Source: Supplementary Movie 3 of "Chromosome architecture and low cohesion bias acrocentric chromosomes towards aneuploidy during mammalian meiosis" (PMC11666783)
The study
The authors film and fix pig oocytes, and also fix human oocytes, to compare how acrocentric chromosomes (centromere near one end, one very short arm) and metacentric chromosomes (centromere nearer the middle) behave in meiosis.

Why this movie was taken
It is one of a set of live examples of the first meiotic division, with no treatment aimed at disturbing division. The oocyte was injected with mRNAs for three markers. Green is Acrocentric-TALE-GFP, which binds a DNA repeat beside the centromeres of all six types of acrocentric chromosome; metacentric chromosomes are not labelled by it. Magenta is mScarlet-hCENPC (kinetochores). Blue is H2B-SNAPf (all chromosomes). Single panel; each frame is a projection of 21 sections 1 µm apart, taken every 4 min. The printed clock is hours:minutes, with 00:00 at anaphase onset, and runs from -02:16 to 05:04. The meiotic stage is also printed. No scale bar is visible in the frames supplied.

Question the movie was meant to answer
How do the green-labelled acrocentric chromosomes and the unlabelled chromosomes move during the first meiotic division, and where does each group end up?

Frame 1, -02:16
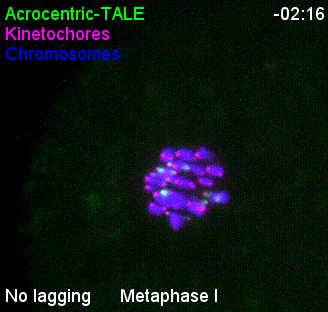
This pig oocyte is in metaphase I, with its homologous chromosomes still joined as bivalents. Each bivalent carries two pairs of sister kinetochores, each pair normally acting together and pulling toward one spindle pole, while cohesin along the arms, distal to crossovers, holds the homologues together. At anaphase, separase cuts that arm cohesin; protected centromeric cohesin keeps sisters paired. One chromosome set then goes into a small polar body and the other stays in the egg. Pigs have 19 chromosome pairs, six of them acrocentric, so TALE lets us ask whether chromosome shape affects alignment, the timing of separation, or destination.

Here the H2B-marked chromosomes are condensed into distinct, mostly ovoid or elongated bodies, gathered in one broad group inside the oocyte. CENPC spots, often two or more per body, mark their kinetochores. TALE foci lie beside CENPC on only some bodies, as expected if a minority are acrocentric; one such body sits at the edge of the group. The gaps between bodies suggest either a plate seen obliquely or incomplete alignment. The spindle is unlabelled and the sections are projected together, so its axis and the attachments cannot be read. No homologues have visibly separated, consistent with anaphase being over two hours away.

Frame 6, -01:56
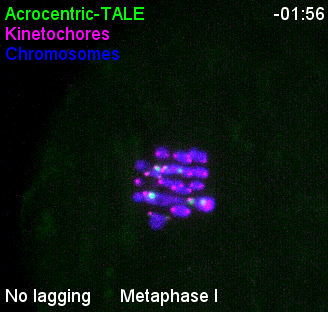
The bivalents hold their metaphase arrangement while the whole group turns slightly and moves toward the nearby cell edge, closing about a tenth of that distance in 20 minutes. Spindles of mouse and pig oocytes migrate to the cortex before anaphase [PMC11095938], so this is probably migration, though the spindle is unlabelled and a turning cell could contribute. Slanting rows of H2B-marked bodies come close to level by -02:04, tip back a little, and become more clearly separated, yet most bodies keep their neighbours. Individual bivalents making their own way to the plate would more likely reshuffle. A few bodies on the side facing the cell edge become more distinct, probably through the same turn, which favours a plate seen obliquely over failed alignment, though neither is proven.

The lowest body has CENPC spots at two opposite corners, with its bulk hanging away from them. This fits a bivalent whose homologous kinetochores are pulled in opposite directions while arm cohesion resists; a faint TALE focus beside one spot suggests it may be acrocentric. The TALE-marked body at the group's edge moves with its neighbours, so it shows no sign of behaving differently. No homologues have separated.

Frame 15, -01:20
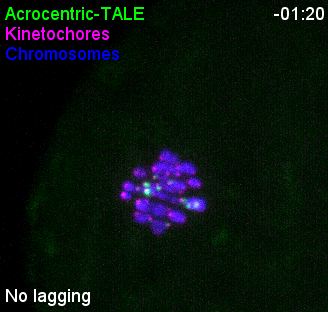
The bivalents are still joined and under tension; the group keeps approaching the cell edge, by about another tenth of the distance, and the plate is probably rolling about its spindle axis. The rows hold with gradual change until about -01:28, then give way within eight minutes to a rounder cluster as bodies above and below the middle regroup. Two bright TALE foci on the side facing the cell edge, once in separate rows, end up almost touching, yet stay on that side. A roll would shift bivalents across the axis while preserving which side their kinetochores face; independent bivalent movements could contribute.

A thin H2B-marked body in the middle has TALE with CENPC at each end. It could be one acrocentric bivalent stretched between opposite poles, but the focus at its end away from the cell edge has stayed beside the TALE-marked edge body since -02:16 and moves with it, so that focus may belong to the edge body instead. The body's stretched shape still suggests, with the lowest body, a spindle axis running roughly toward the nearby cell edge, though the spindle is unlabelled. The edge body, on the side away from the cell edge, keeps its place, and no homologues have separated.

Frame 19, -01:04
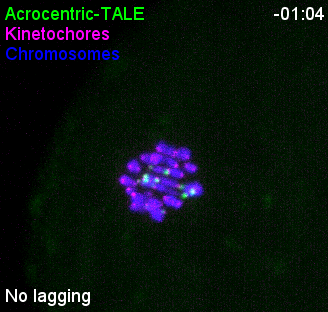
The oocyte is still in metaphase I, and its bivalents hold their arrangement while the whole group drifts, partly along the nearby cell edge and partly toward it. Bodies keep most of their neighbours, so movement of the spindle or the entire oocyte explains this better than bivalents travelling alone. The lower bodies partly merge, and the two bright TALE foci on the side facing the cell edge become one, probably through overlap as the slow roll continues. The thin middle body stays extended, consistent with sustained opposing pulls.

The clearest local change is beside the TALE-marked edge body, where three TALE foci now resolve. One lies within its H2B mass, and one, with CENPC, keeps its earlier place between the body and the group. The third, bright, stands out from about -01:12 just beyond the body's margin, toward the neighbouring bivalent. The edge bivalent may be turning, its kinetochore may be drawing a centromere out, or the third focus may belong to an overlapping acrocentric that the roll is uncovering. No homologues have separated.

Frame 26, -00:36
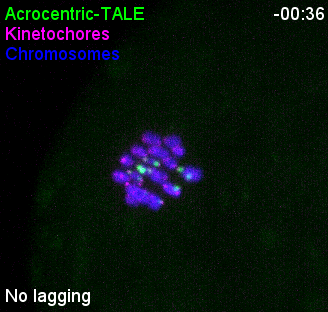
The oocyte is still in metaphase I, and its bivalents stay joined while the whole array tilts and comes nearer the cell edge, by roughly a further tenth of the distance. The long axes of most bodies swing together from a slant of about 15° to about 30°, mostly between -01:00 and -00:44, while neighbours largely keep their order. A turning spindle or oocyte explains such shared motion better than bivalents moving singly. The axis still points roughly toward the nearby cell edge, and a wider gap separates the middle and lower bodies.

This turn clarifies one acrocentric. The bright TALE focus that stood out just beyond the edge body moves onto the tip of the elongated bivalent next to it by -00:48 and stays there, so it was probably that bivalent's centromere all along. A second TALE focus, with CENPC, remains between the edge body and the group; its owner is unclear. The edge body keeps its own internal TALE focus and outer position, so late alignment remains possible, but neighbouring acrocentrics sit within the group. No homologues have separated.

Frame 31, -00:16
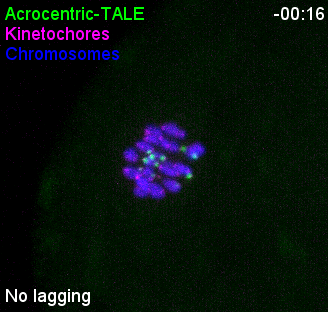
The oocyte remains in metaphase I, 16 minutes before anaphase, with its bivalents still joined. The array turns slightly, easing part of the earlier slant and carrying the edge body along. In the middle, the bright TALE cluster opens by about -00:20 into at least four separate foci. Since the surrounding H2B-marked bodies show no split, this is probably several acrocentric centromeres coming out of overlap as the array rolls, not homologues parting.

The elongated acrocentric changes most clearly: from about -00:24 its TALE focus sits just beyond the end of its H2B mass, facing away from the nearby cell edge. Its kinetochore is probably drawing the near-terminal centromere poleward while arm cohesion holds the bulk back, though rotation could also expose it.

The unassigned TALE focus beside the edge body keeps step with that body and its internal focus throughout. The two may therefore be homologous centromeres of one acrocentric bivalent with arms hanging outward, which weakens the case for failed alignment.

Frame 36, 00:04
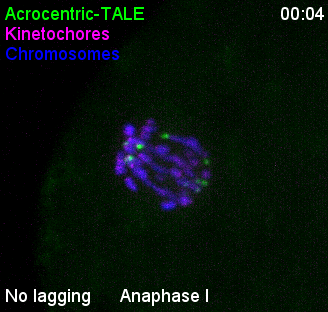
The oocyte enters anaphase I: its homologues let go of each other and move toward opposite poles, presumably because separase has now cut arm cohesin. The array stays compact through -00:04, though the central TALE foci draw into two pairs, probably homologous acrocentric centromeres facing opposite poles. By 00:00 the foci have spread to both sides, and by 00:04 two sets have formed, one toward the nearby cell edge and one deeper inside, confirming the inferred spindle axis.

Several TALE foci, especially in the deeper set, lie at its outer face with H2B-marked arms trailing, as expected when kinetochores lead near-terminal centromeres. The edge body now appears as a long strand with a TALE focus at each end, supporting a properly bioriented acrocentric bivalent over failed alignment. Its focus on the cell-edge side is behind the others there. Thin strands still span the gap, probably trailing or incompletely resolved arms. Some lack obvious TALE, so delayed arm separation is not clearly confined to acrocentrics.

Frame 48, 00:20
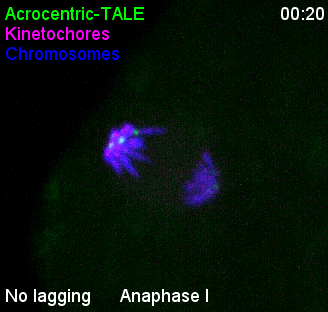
The homologues have now separated completely: by 00:12 no H2B strand spans the gap, so the threads seen at 00:04 were trailing or late-resolving arms rather than lasting bridges. Both sets carry TALE foci, consistent with acrocentric homologues going to opposite poles. The sets' outer faces move apart more slowly than the space between them clears, so much of this clearing comes from arms being drawn in behind their kinetochores, with probably some spindle elongation.

In the set near the cell edge, CENPC is concentrated on the leading side and the arms fan back toward the former plate. The edge acrocentric's homologue still trails there at 00:12, but by 00:20 its TALE focus reaches the set with its long arm behind. Its slight delay therefore looks transient, and its protruding arm is not a lagging centromere.

The deeper set also compacts; its faint TALE probably reflects movement out of the imaged depth, not loss of acrocentrics.

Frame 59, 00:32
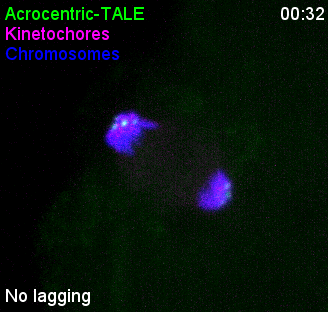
The oocyte is finishing chromosome segregation, and spindle elongation is probably now doing more of the work. The outer faces of the two homologue sets keep moving apart at about their earlier pace, but this now accounts for most of the widening gap, as expected if midzone microtubules slide and push the poles outward, though the spindle is unlabelled. The line joining the sets also tilts, so the spindle or oocyte is still turning. The outer set reaches the cell edge, and by 00:32 the cytoplasm around it is much dimmer while the brighter cytoplasm begins to draw back beside it, probably the first sign of the polar body bulging out.

Each set draws its arms in, and the separate fingers merge into compact masses. The edge acrocentric's TALE focus is now embedded in the outer set while its arm still protrudes but is shorter, confirming that its delay was transient.

In the deeper set, H2B brightens and at least two TALE foci reappear on the outer face, supporting the imaging-depth explanation. Acrocentrics therefore remain in both sets, their centromeres leading in the deeper one, and no chromosome is visibly left between.

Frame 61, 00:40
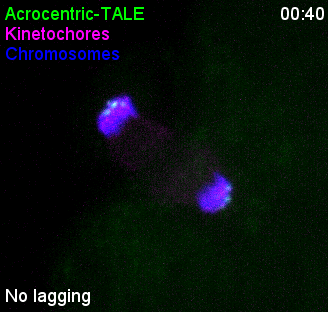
The oocyte is in late anaphase and is extruding its first polar body. The centres of the homologue sets move about a fifth farther apart in eight minutes, nearly all because the outer set moves outward while the deeper set ends close to where it started. Midzone sliding probably contributes; in mouse oocytes, actin polymerised at anaphase onset also propels the spindle into the cortex, which bulges out [PMC6168559]. Neither is labelled here.

Faint unbound CENPC marks the spindle region between the sets, and by 00:40 this haze has narrowed at its middle. The bright cytoplasm has drawn in beside that waist, leaving the outer set beyond it in a dimmer lobe. Early actomyosin ring constriction would explain both, although the membrane is unlabelled and rotation may contribute.

The edge acrocentric's arm shortens steadily and is nearly absorbed, completing its recovery. Several TALE foci now line the outer set's leading face, matching those on the deeper set, so acrocentric centromeres lead toward both poles, and no chromosome is visible between.

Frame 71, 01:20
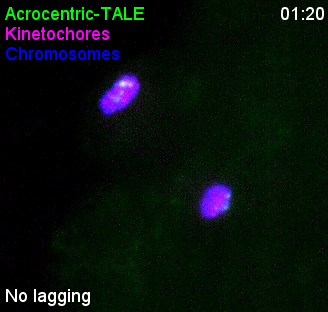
The oocyte is finishing its first division: the polar body separates and the anaphase spindle is probably taken down. Between 00:40 and 00:48 the diffuse CENPC haze splits at its waist, leaving one patch beside each set. Both patches then shrink, the outer one starting first and leaving only a faint glow near its set, while the deeper one survives as a small wedge until about 01:12. The outer set sits in a dim, rounded lobe of cytoplasm, the first polar body, set off by a notch from the brighter egg. A contractile ring has probably pinched the midzone while spindle microtubules disassemble, although neither membrane nor tubulin is labelled. The sets still separate by about 15%, but over 40 minutes rather than eight, so elongation has slowed sharply, and rotation may contribute.

Protruding arms on both sets are drawn in by 00:48, and each set rounds into a smooth, compact ovoid with no chromosome left between. Acrocentric TALE foci stay on the deeper set's far face. On the outer set they move from the leading edge into the projected mass by 01:08, probably because that set rolls, not because centromeres rearrange. Acrocentrics therefore remain in both sets, with no sign of exclusion from either.

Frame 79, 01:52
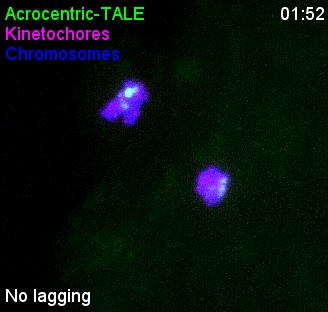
Both chromosome sets seem to be leaving the tight packing of anaphase, probably as the oocyte moves toward meiosis II without rebuilding an interphase nucleus. In other mammalian oocytes, CDK1 is rapidly reactivated at this point and a new spindle forms with no interphase between [PMC4418673]; neither is labelled here. Little changes until 01:40. By 01:48 the outer set, in the polar body, opens into lobes with a deep cleft, and the egg's set becomes rounder and broader, with a slightly uneven outline. The near-simultaneous change hints at shared cell-cycle timing, though rotation could expose some of the lobes.

Acrocentric TALE foci remain together: the outer set has a bright cluster within its upper lobe and a weaker one where the lobes join, while the egg's set keeps a row along its far face. Loosening therefore has not scattered the acrocentric centromeres. The sets also draw about a sixth closer, mostly after 01:40, with both sets moving toward each other; rotation of the egg and polar body is a likely cause, but is not shown. No chromosome rejoins the other set.

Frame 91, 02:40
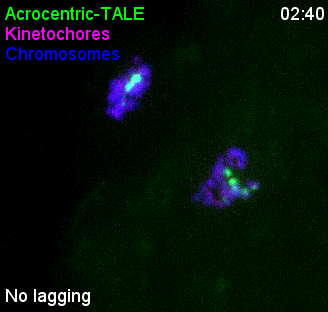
The egg's chromosomes are now coming apart from one another, probably as a meiosis II spindle forms and its microtubules begin pushing and pulling them, though tubulin is unlabelled. The compact set is only roughening at 02:00, sheds bodies at its rim by 02:08, and opens into separate clumps by 02:24. By 02:40 it is a loose, curved array of H2B-marked bodies, with no metaphase plate yet. The two sets come closest at 02:08, then move apart by about a third by 02:40, probably as the cells turn or the egg's set shifts.

The acrocentric centromeres stay neighbours at first, their TALE foci clustering near the middle at 02:08–02:16, then spread into five or six foci, mostly along the concave side. Six would match one chromosome from each acrocentric pair, supporting balanced segregation, but overlap or resolved sister centromeres make the count tentative.

The polar-body set also loosens, broadening and putting out small bodies at its rim from about 02:00, as early as the egg's set. This supports shared timing. It goes no further: by 02:24 most of these bodies have drawn back in, one small body stays at the edge, and the TALE foci merge into one bright streak. The polar body may lack what it needs to build or keep a working spindle.

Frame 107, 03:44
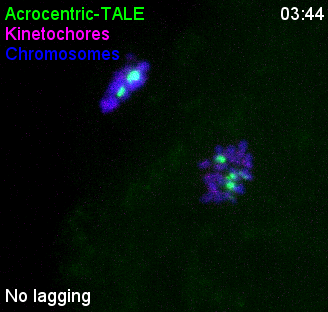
The egg's chromosomes are probably being organised by a meiosis II spindle, with most of the rearrangement over by about 03:00. The curved array breaks up first: by 02:52 an upper group has moved off, carrying one TALE-marked centromere away from the rest, and by 03:00 the whole set has become a broad, roughly square patch. It then changes slowly, resolving into many short H2B-marked bodies with gaps. This could be a metaphase II plate seen nearly face-on, or chromosomes still congressing; with the spindle unlabelled, neither can be chosen.

About five or six TALE foci remain visible, shifting and partly overlapping, so a balanced acrocentric share is still plausible but not proven. The acrocentrics now lie among unlabelled chromosomes instead of in one cluster, suggesting that their earlier grouping was inherited from anaphase I.

The polar-body chromosomes stay packed as the set narrows. Their TALE streak separates gradually into two clumps, through small internal movements or slow rotation, with no individual chromosomes dispersing.

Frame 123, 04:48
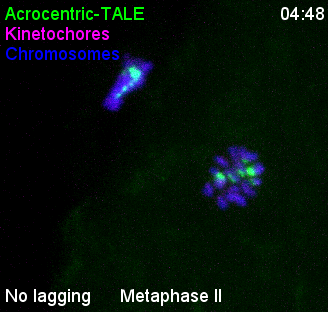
The egg's chromosomes have settled into metaphase II, the stage printed from 04:16 and the point where mammalian eggs normally arrest with sister chromatids still joined. Chromosomes that jutted from the patch until about 04:16 come closer in, leaving a rounder rosette of separate H2B-marked bodies, many pointing outward. This now favours a plate seen nearly face-on, with the unlabelled spindle's axis roughly along the line of sight.

The two brightest TALE foci turn about each other by roughly 75°, fastest between 04:04 and 04:36, and rim chromosomes turn the same way. The whole plate is therefore probably rotating with its spindle or egg. About six TALE foci cross the plate's inner part, again fitting one homologue from each acrocentric pair, though overlap prevents certainty. "No lagging" agrees with the clean separation seen.

In the polar-body set, one TALE clump stays compact while the other stretches into a beaded chain, so its acrocentric centromeres shift slightly, but its chromosomes remain packed.

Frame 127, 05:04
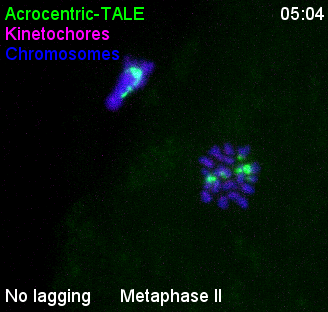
The egg is holding metaphase II, as expected of an arrested mammalian egg awaiting fertilisation, and its plate now rotates slowly: the chromosomes and the line between the two brightest TALE foci turn roughly 10° in 16 minutes, well below the earlier peak rate. Chromosomes keep most of their neighbours but spread slightly and resolve better, through small individual movements or a slight tilt of the plate. Some 16 to 19 H2B-marked bodies can now be picked out, compatible with the 19 of a balanced egg set, though overlap prevents an exact count.

About six TALE foci persist. Around 04:56 a central one shifts toward its neighbour on one side, opening a TALE-free gap, so acrocentric centromeres still jostle within a stable plate. Sister attachments cannot be read, because CENPC is not clearly resolved.

The polar-body set stays packed, its TALE chain changing only slightly. Overall, both acrocentric and unlabelled chromosomes ended up in both cells. The one trailing acrocentric recovered, and this single division shows no clear bias by chromosome shape.

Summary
In meiosis I, arm cohesin holds homologous chromosomes together against opposing spindle pulls until separase, by known biology, cuts it. Sisters normally stay paired at their centromeres. From -02:16 this pig oocyte held joined bivalents while the array turned and moved toward the nearby cell edge, shortening that distance by about a third by -00:24; this is probably the spindle migration known from mouse and pig oocytes [PMC11095938], though the spindle is unlabelled. At 00:00–00:04 the homologues parted. Acrocentric centromeres moved toward both poles, many leading with their arms behind; one acrocentric at the array's edge trailed but joined the outer set by 00:20. The gap was free of chromosomes by 00:12, and the sets moved apart quickly until about 00:40. A dim bulge around the outer set from about 00:32, and a narrowing waist by 00:40, marked polar body extrusion. Both sets then rounded up. From about 01:44 both loosened. The egg's chromosomes spread, without visibly forming a nucleus, and reached the stage printed as metaphase II by 04:16. The polar-body set put out a few bodies around 02:00–02:16, then packed together again and stayed so through 05:04.

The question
The movie answers this partly. Acrocentric and unlabelled chromosomes separated in the same anaphase and reached both cells. The 00:04–00:32 frames show TALE foci in both sets, with no chromosome left between; 01:52 and 05:04 show that both sets keep TALE. At 05:04 about six TALE foci among some 16 to 19 resolvable bodies are compatible with a balanced egg of 19, but overlap makes both counts approximate, and the packed polar-body set cannot be counted. The trailing acrocentric recovered, so no lasting difference appeared. Unlabelled chromosomes could not be followed one by one inside the compact sets, and a single normal division cannot reveal a small bias in error rates.

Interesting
First, acrocentric centromeres stayed grouped on one face of the egg's set after anaphase (01:52), and at 05:04 they formed a band across the plate's inner part. They may associate through shared repeats or inherit their positions from meiosis I. The grouping is clear here; its cause is a guess. In another oocyte of the study (Supplementary Movie 4) the egg's TALE foci sat on opposite sides of the compact set, so it may not be general. Tracking in 3D across many oocytes, with a metacentric centromere marker as control, would test it.

Second, the polar-body chromosomes began to loosen together with the egg's, then repacked while the egg's formed a plate. In Supplementary Movie 4 the polar-body chromosomes scattered for more than an hour before bunching, so the polar body can go further than it did here. How long its CDK1 activity or spindle lasts may differ between oocytes; this is a guess, and imaging tubulin, membrane and a CDK1 activity sensor would help.

Third, discrete CENPC spots, obvious at -02:16, are hardly visible at 05:04, while TALE is bright. Their contrast had already halved by -00:16, within metaphase I, and the CENPC signal in the cytoplasm fell as well. Bleaching or loss of the marker therefore explains this better than kinetochores holding less CENPC in meiosis II. Fixed oocytes stained for endogenous CENPC at both stages would decide.

